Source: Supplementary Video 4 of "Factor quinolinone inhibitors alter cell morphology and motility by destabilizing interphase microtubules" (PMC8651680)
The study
The authors treat two telomerase-immortalised, non-cancer human cell lines, fetal hepatocytes (FH-B) and retinal pigment epithelial cells (RPE), with FQI1, a small molecule first characterised as an inhibitor of the transcription factor LSF, and examine the microtubules, shape and movement of cells outside mitosis.

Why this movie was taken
It is the drug-treated half of a cell-tracking experiment in sparsely seeded FH-B cells; a separate movie shows the vehicle (DMSO) control. Cells were held around G1/S with 2 mM thymidine overnight, given 4 µM FQI1 for 1 h, stained for 10 min with the live nuclear dye NucSpot Live 650 (white), then filmed with FQI1 still present. Single panel, 20x objective, one frame every 2 min for 2 h; the clock shows hours:minutes from the start of imaging. The asterisk denotes a cell also presented in a figure of the paper. Scale bar 50 µm.

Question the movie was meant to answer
How do individual FH-B cells, followed by their nuclei, move over 2 h in the presence of FQI1, and how far do they end up from where they started?

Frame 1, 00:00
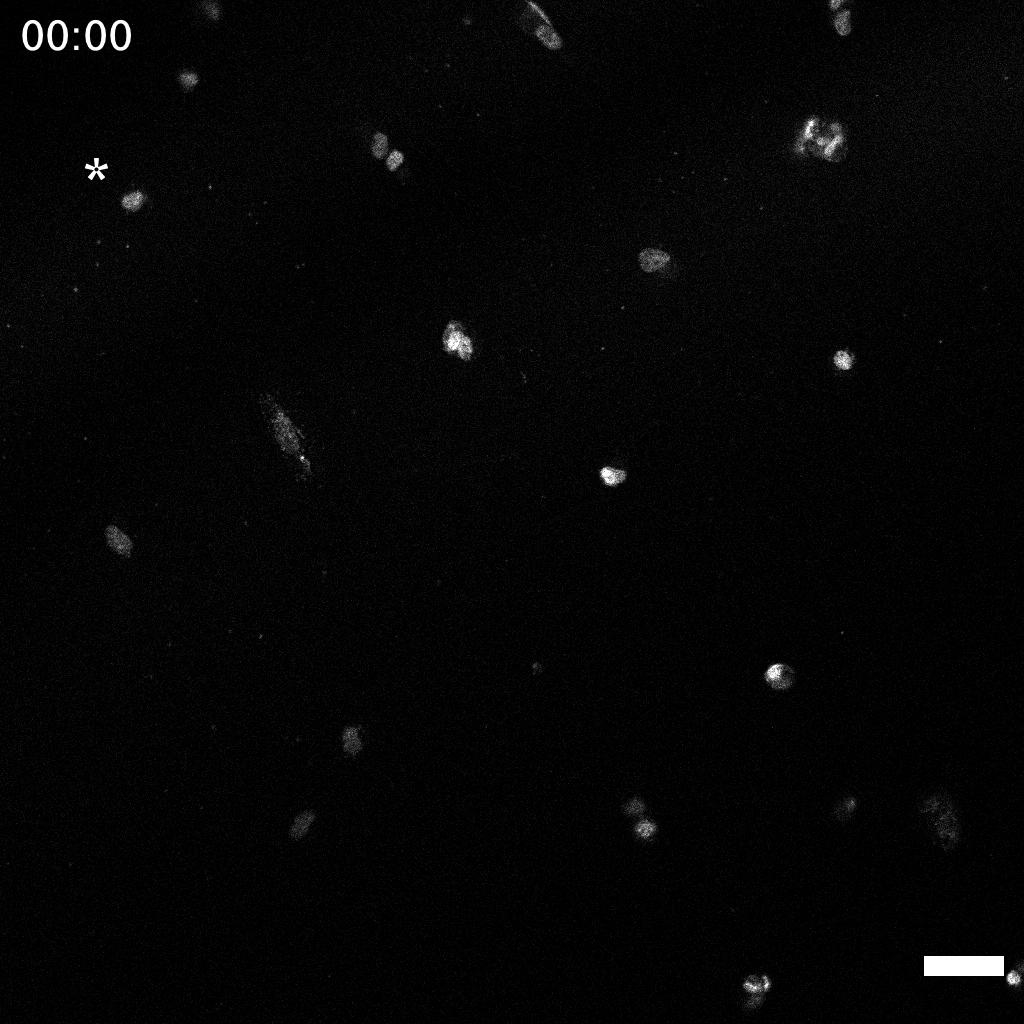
These are isolated fetal hepatocytes, immortalised with telomerase but not cancerous, and each is free to crawl over the substrate with few neighbours in its way. A crawling cell normally pushes out an actin-rich front, grips through adhesions and contracts its rear. Microtubules help keep one front dominant by steering traffic and adhesion turnover, and the nucleus is carried along by actomyosin and microtubule motors. Only DNA is labelled, so each nucleus serves as a proxy for its cell's position, while fronts, microtubules and cell outlines go unseen. The experiment probes whether FQI1, present for just over an hour already, alters this movement in cells outside mitosis; thymidine holds most of them around G1/S, which limits division as a confounder.

At the start, roughly twenty nuclei lie scattered, many tens of micrometres apart. Most, including the asterisked one (about 14 by 10 µm), are smooth ovals about 10–20 µm long, as expected of interphase. Others are in touching pairs or lobed, which could mean close neighbours, binucleate cells or misshapen nuclei. A few are small and intensely stained, and one cluster contains bright bars; condensed, possibly dying cells are a guess there. One elongated cell carries grainy dye that seems to extend beyond its nucleus. A single frame says nothing yet about motility; these positions are the origins for the tracks.

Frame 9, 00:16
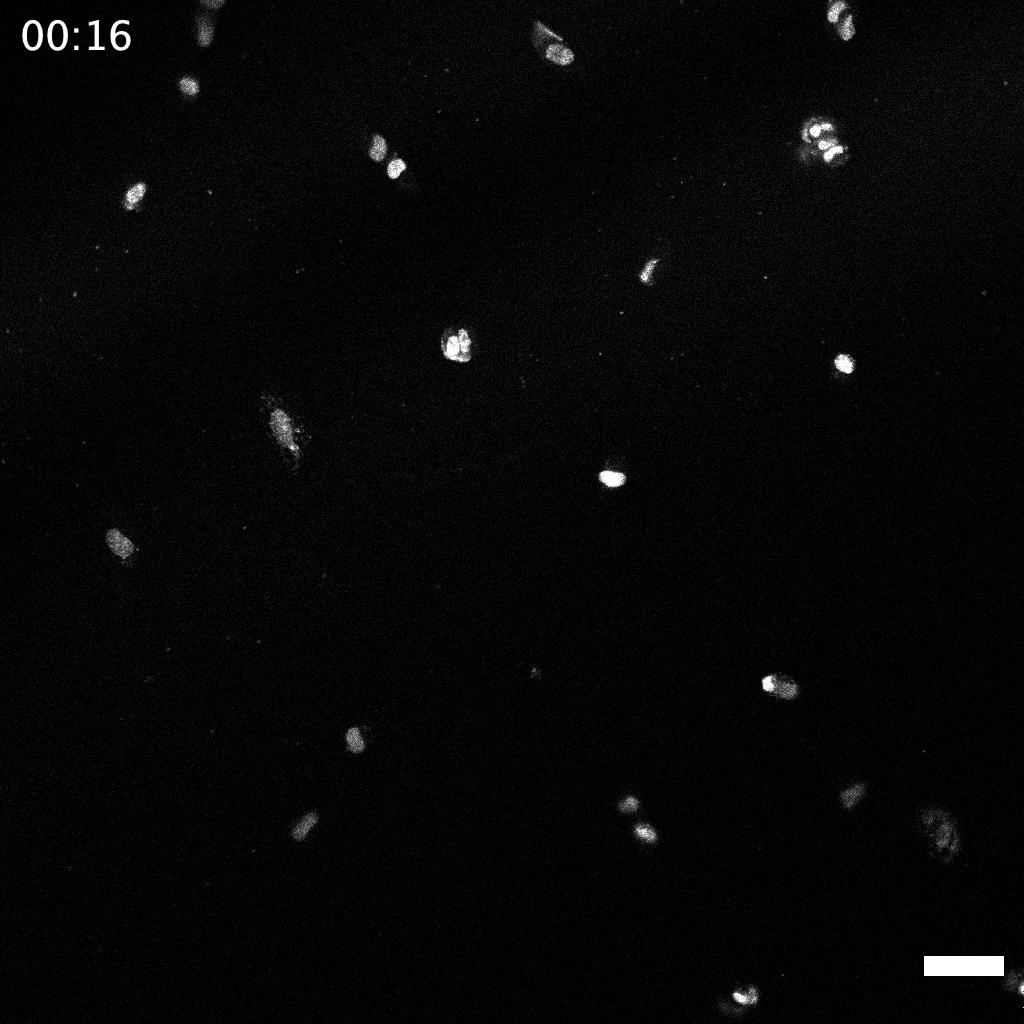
The cells are mostly making small, uncoordinated moves while their nuclei change shape. Debris shifts by about 3 µm, so field drift accounts for much of the smallest motion. Allowing for that, the asterisked cell has carried its nucleus only about 6 µm, and the nucleus has lengthened. A few cells travel roughly 8–12 µm, each in its own direction, so they have not simply stopped. One loose pair of nuclei in the lower field separates from about 15 to 21 µm, favouring two cells over one binucleate cell.

The sharpest event is in one central cell: its oval nucleus shrinks and becomes crescent-like by 00:10, then a narrow, dense band by 00:14. This could be chromosomes aligning in a mitotic cell that escaped thymidine, or a nucleus being folded or collapsing; whether it divides, re-expands or fragments would help decide. Many other nuclei brighten, and the lobes within clusters sharpen, probably reflecting continuing dye uptake, though some condensation is possible.

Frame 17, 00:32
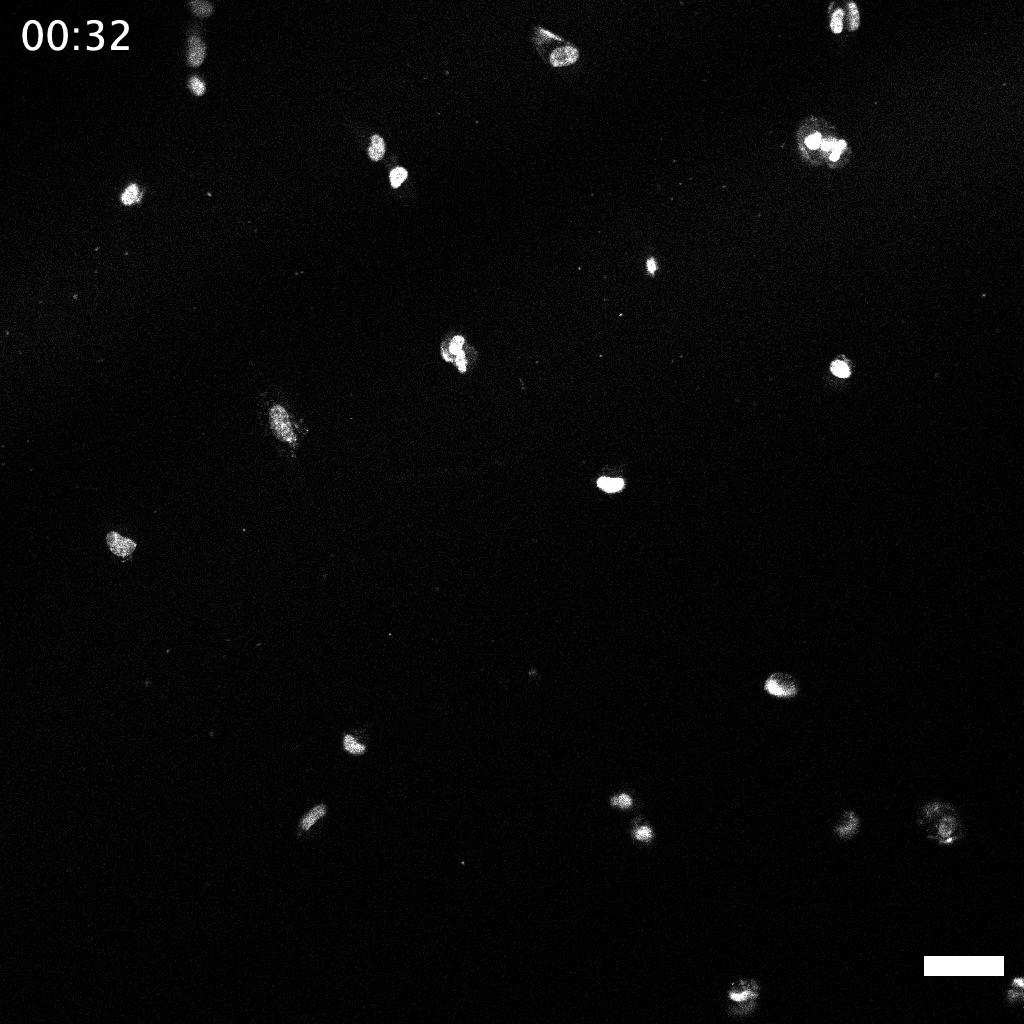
The cells keep jostling in different directions, with displacement still uneven. Debris is now nearly stationary, so these moves are real. One lower-right cell carries its nucleus about 18–19 µm, mostly after 00:22, as the nucleus rounds and briefly dims, perhaps leaving focus. An upper-left nucleus advances about 10 µm toward a smaller one, while most shift 7 µm or less. Several nuclei stay put but change outline: one bends into an arc and others turn angular or notched. Forces probably act on these nuclei without carrying the whole cell steadily in one direction, although the cell edges are unseen.

The central cell's narrow band shortens into a compact, intensely stained body of about 10 by 6 µm by about 00:24 and stays that way, without separating into two chromosome sets. Its total dye signal hardly changes while other nuclei gain, so its DNA is packed into a smaller profile. That modestly favours nuclear collapse, but a flat nucleus turned on edge or a compact metaphase plate held without anaphase remains possible. In both large clusters separate bodies sharpen within dim dye, and the one nearer the centre of the field shows two distinct ovals. They brighten no faster than isolated nuclei and do not shrink overall, so continuing dye uptake explains this better than condensation.

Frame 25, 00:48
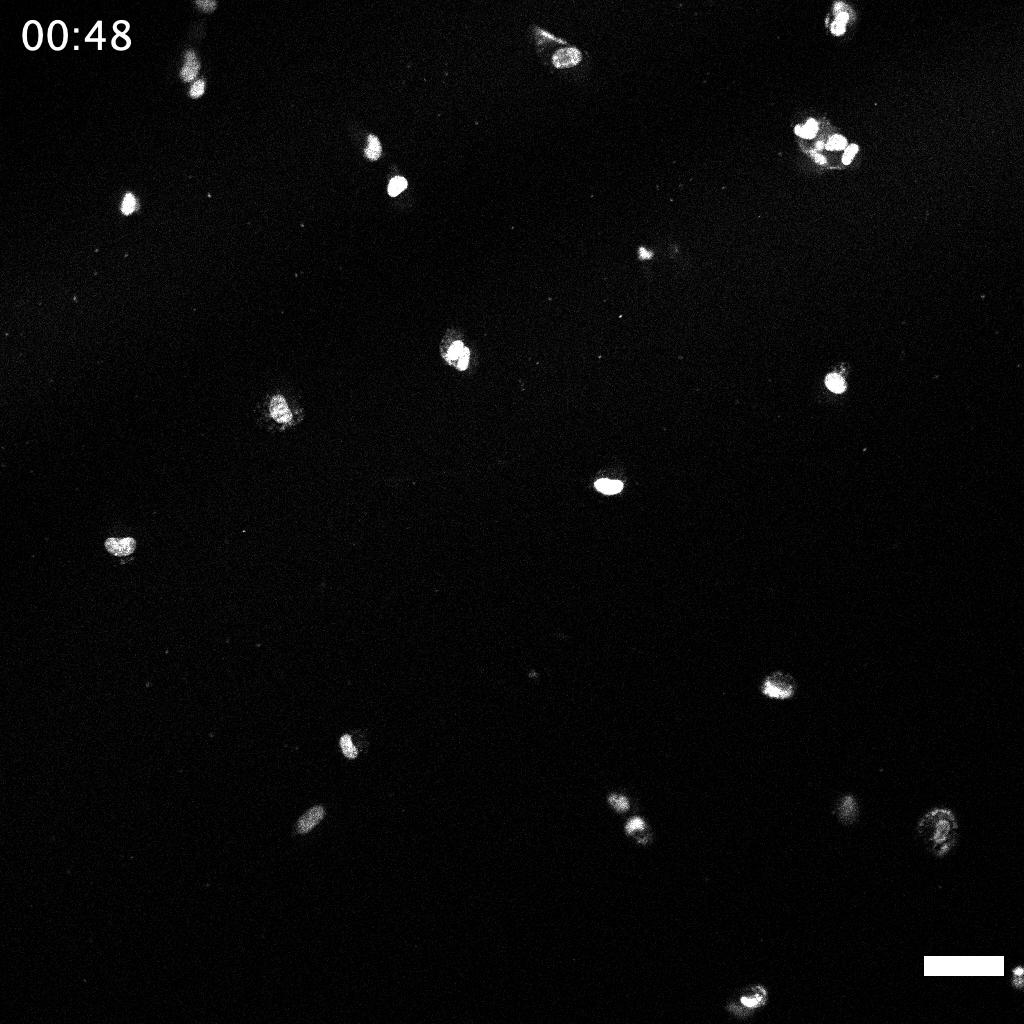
The cells remain alive to mechanical forces but gain little ground: most nuclei shift 6 µm or less, while a handful move 8–13 µm in unrelated directions. One upper-left nucleus travels about 10 µm to press against its neighbour. The lower-right nucleus that had run 18–19 µm goes all the way back by 00:42. In the left-hand cell with grainy dye, the dyed profile shortens abruptly from about 55 to 36 µm between 00:32 and 00:40 as the nucleus advances. The cell has probably let go of a trailing end and contracted, though dye need not mark its edge. The arc-shaped nucleus partly straightens and a left-hand nucleus becomes notched nearly in place, suggesting fluctuating cytoskeletal forces without enough polarity for sustained crawling in most cells, though no control is shown here.

In the upper-right cluster, from about 00:38, the dense masses part into at least four or five unequal bodies, some 40 µm across overall. That is not a clean two-way division; fragmentation of dying cells, multilobed nuclei or disordered mitosis could produce it. The central cell's compact body never splits, so anaphase looks less likely still. From about 00:34 a faint, changing granular arc appears beside it, and the body itself dims and returns within minutes. It is probably a loosely attached, dying cell tumbling through focus.

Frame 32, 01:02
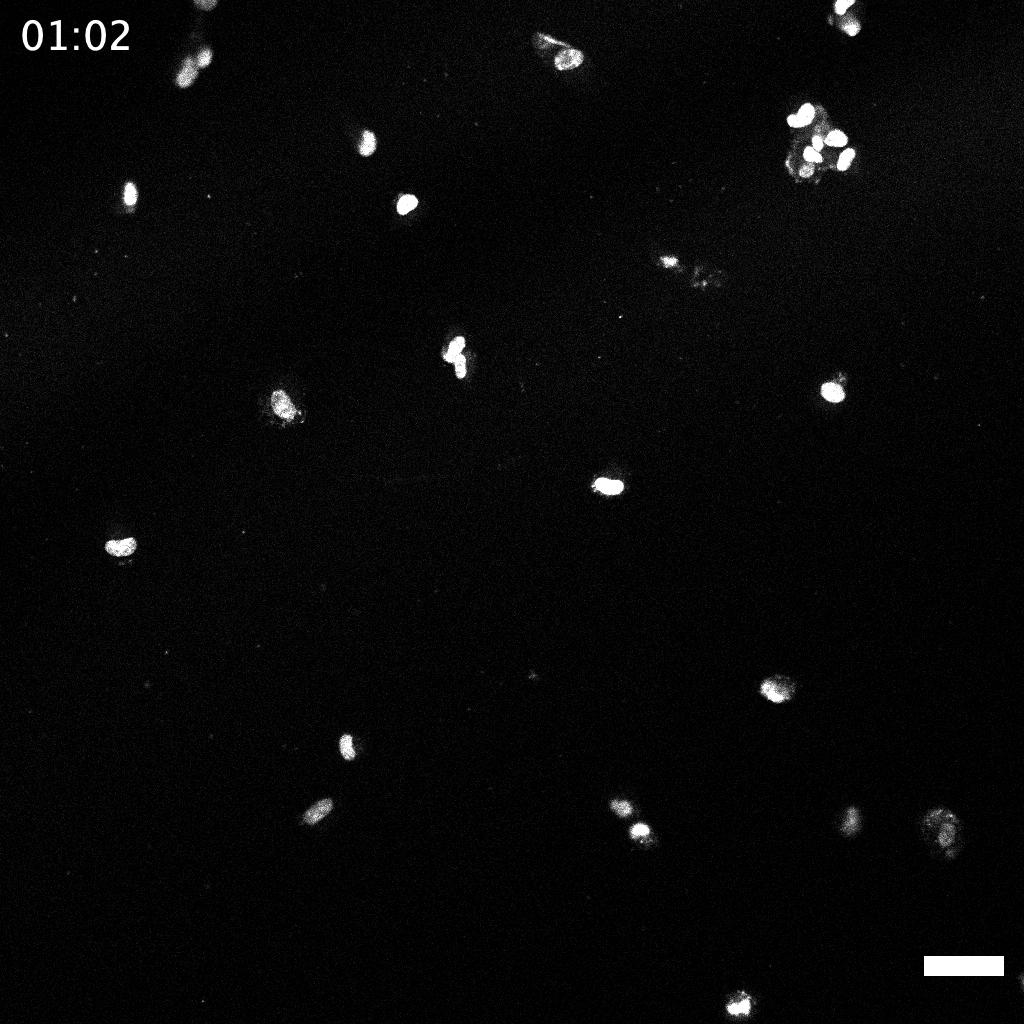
The cells still show local, uncoordinated movement: most nuclei stay within about 6 µm while a few travel farther. In the upper-left-of-centre pair, one nucleus crawls steadily about 13 µm away while its partner shifts only about 4–5 µm, widening their gap from roughly 28 to 45 µm. At least this cell, then, can sustain a direction in FQI1. Of the touching upper-left nuclei, the larger stays within about 4 µm while the smaller swings some 20 µm around it without separating. The lower-right nucleus runs out again, about 21 µm between 00:42 and 00:56, and is already turning back, so it retraces one line and does not explore.

In the upper-right cluster, the dense bodies spread within a shared haze of dye and a fainter body becomes clear at its edge. Several are smooth ovals around 10–13 µm, making crowded cells or a multinucleate cell more plausible than debris from one dying nucleus. In the smaller cluster, two oval nuclei slide from side by side to end to end, from roughly 19 to 27 µm overall, probably through cytoskeletal pulling. The central cell's compact body stays unsplit and flickering, and it and its granular companion shift together by about 16–25 µm, fitting a loosely attached, damaged cell better than active crawling.

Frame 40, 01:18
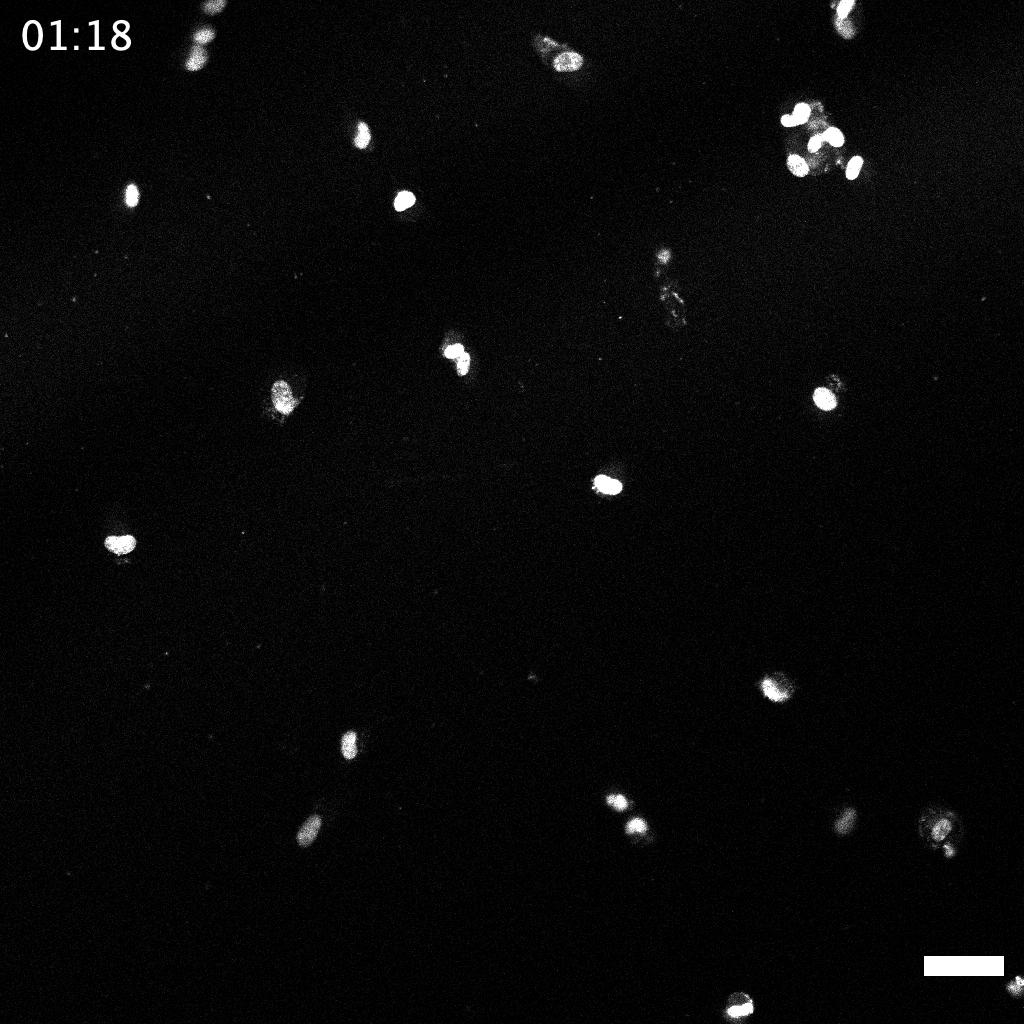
Movement stays mostly local, but a few cells keep a direction. The touching upper-left nuclei stop circling and advance together by about 10–14 µm toward a third nucleus, their spacing still near 15 µm. In the lower left, one oval nucleus reorients and moves about 13 µm away from a nearly stationary neighbour. The departing cell noted earlier slows, gaining only about 6 µm. The lower-right nucleus completes its return by 01:08 and starts out again, about 26 minutes after the previous turn at that end, so its back-and-forth looks rhythmic. Periodic cortical contraction could drive such swings, but the cell edge is unseen. FQI1 has therefore not abolished motility; whether it reduces it needs the control.

Inside the upper-right cluster, one nucleus slides about 11 µm past a fainter one and ends as a smooth oval at the edge. This again argues against simple debris, though outlines are needed to tell crowded cells from a multinucleate one. The paired ovals in the smaller cluster fold back together, from about 27 to 22 µm, so their stretching was partly reversible. The granular material swings roughly 27 µm around the central cell's compact body, mostly by 01:08, probably passively on a loose attachment.

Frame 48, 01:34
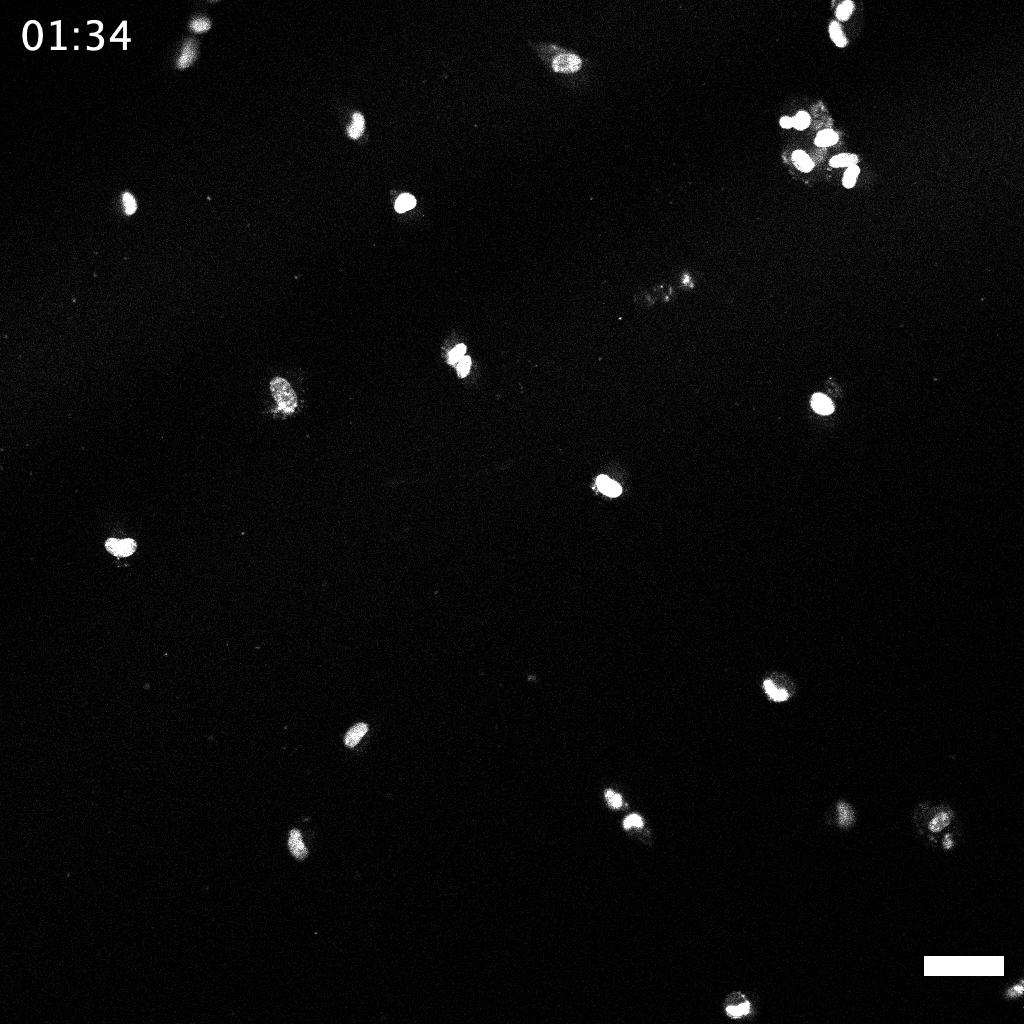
The cells still reposition mainly over short distances, but a few keep separating. In the lower left, the formerly stationary nucleus shifts about 7 µm while its partner advances another 10 µm the opposite way, widening their gap from roughly 59 to 77 µm. Both nuclei reorient or indent, so forces probably act on them as the unseen cell bodies move. The upper-left pair also loosens, from about 15 to 20 µm, so that contact is not fixed. Most other nuclei gain 5 µm or less; the lower-right nucleus reaches its far end near 01:22 and swings back about 14 µm by about 01:32.

In the upper-right cluster, one of two central nuclei moves some 17–20 µm to meet the edge nucleus. Their close passage makes identity uncertain, but intact ovals rearranging suits crowded cells or a multinucleate cell.

The central cell's compact body has not reopened into an oval. It stays small and unsplit, and the grainy dye beside it pivots with it while remaining broken into specks. That strengthens the reading of a collapsed nucleus in a loosely held, probably dying cell and weakens mitotic arrest, though a tilted nucleus in a detached cell cannot be excluded.

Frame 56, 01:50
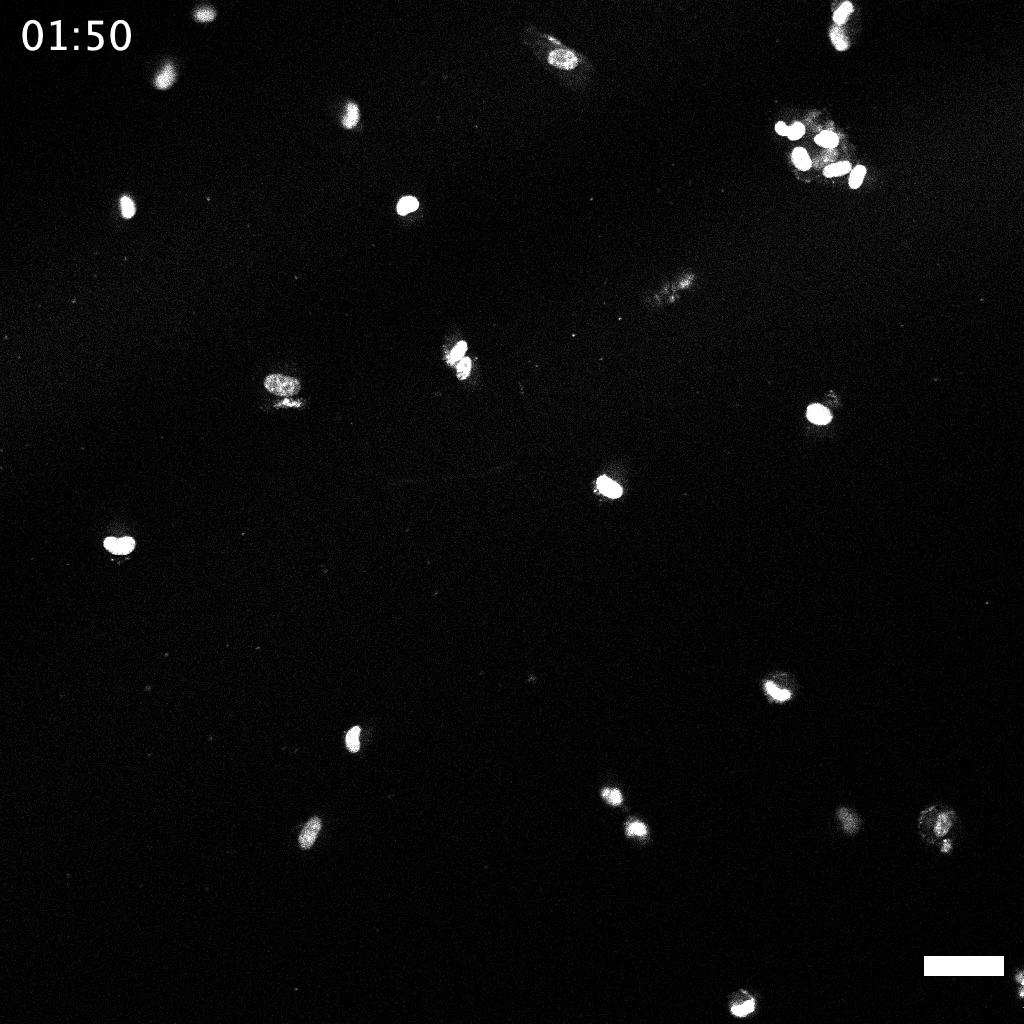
The cells still move unevenly, and some reverse rather than holding a course. The upper-left pair breaks apart gradually, its gap growing from about 20 to 45 µm: the lower nucleus backs away by roughly 20 µm while its partner moves about 7 µm the other way. Loss of a cell–cell contact followed by repolarisation could explain this, though no edges are visible. In the lower left, the travelling nucleus turns and comes back about 10 µm, narrowing that gap from 77 to roughly 65 µm; such doubling back shortens net displacement relative to path length. The lower-right nucleus makes one smaller swing, about 10 µm by 01:38, and then nearly stops, so its rhythm is dying away.

In the left-hand cell with grainy dye, the nucleus swings from upright to nearly horizontal while moving only about 5 µm, mostly after 01:42. Bright material beside it is left as a separate band, probably extranuclear dye. In other cells, dynein and actomyosin can turn nuclei this way.

The central cell's compact body and granular dye stay small and broken up, with no sign of recovery.

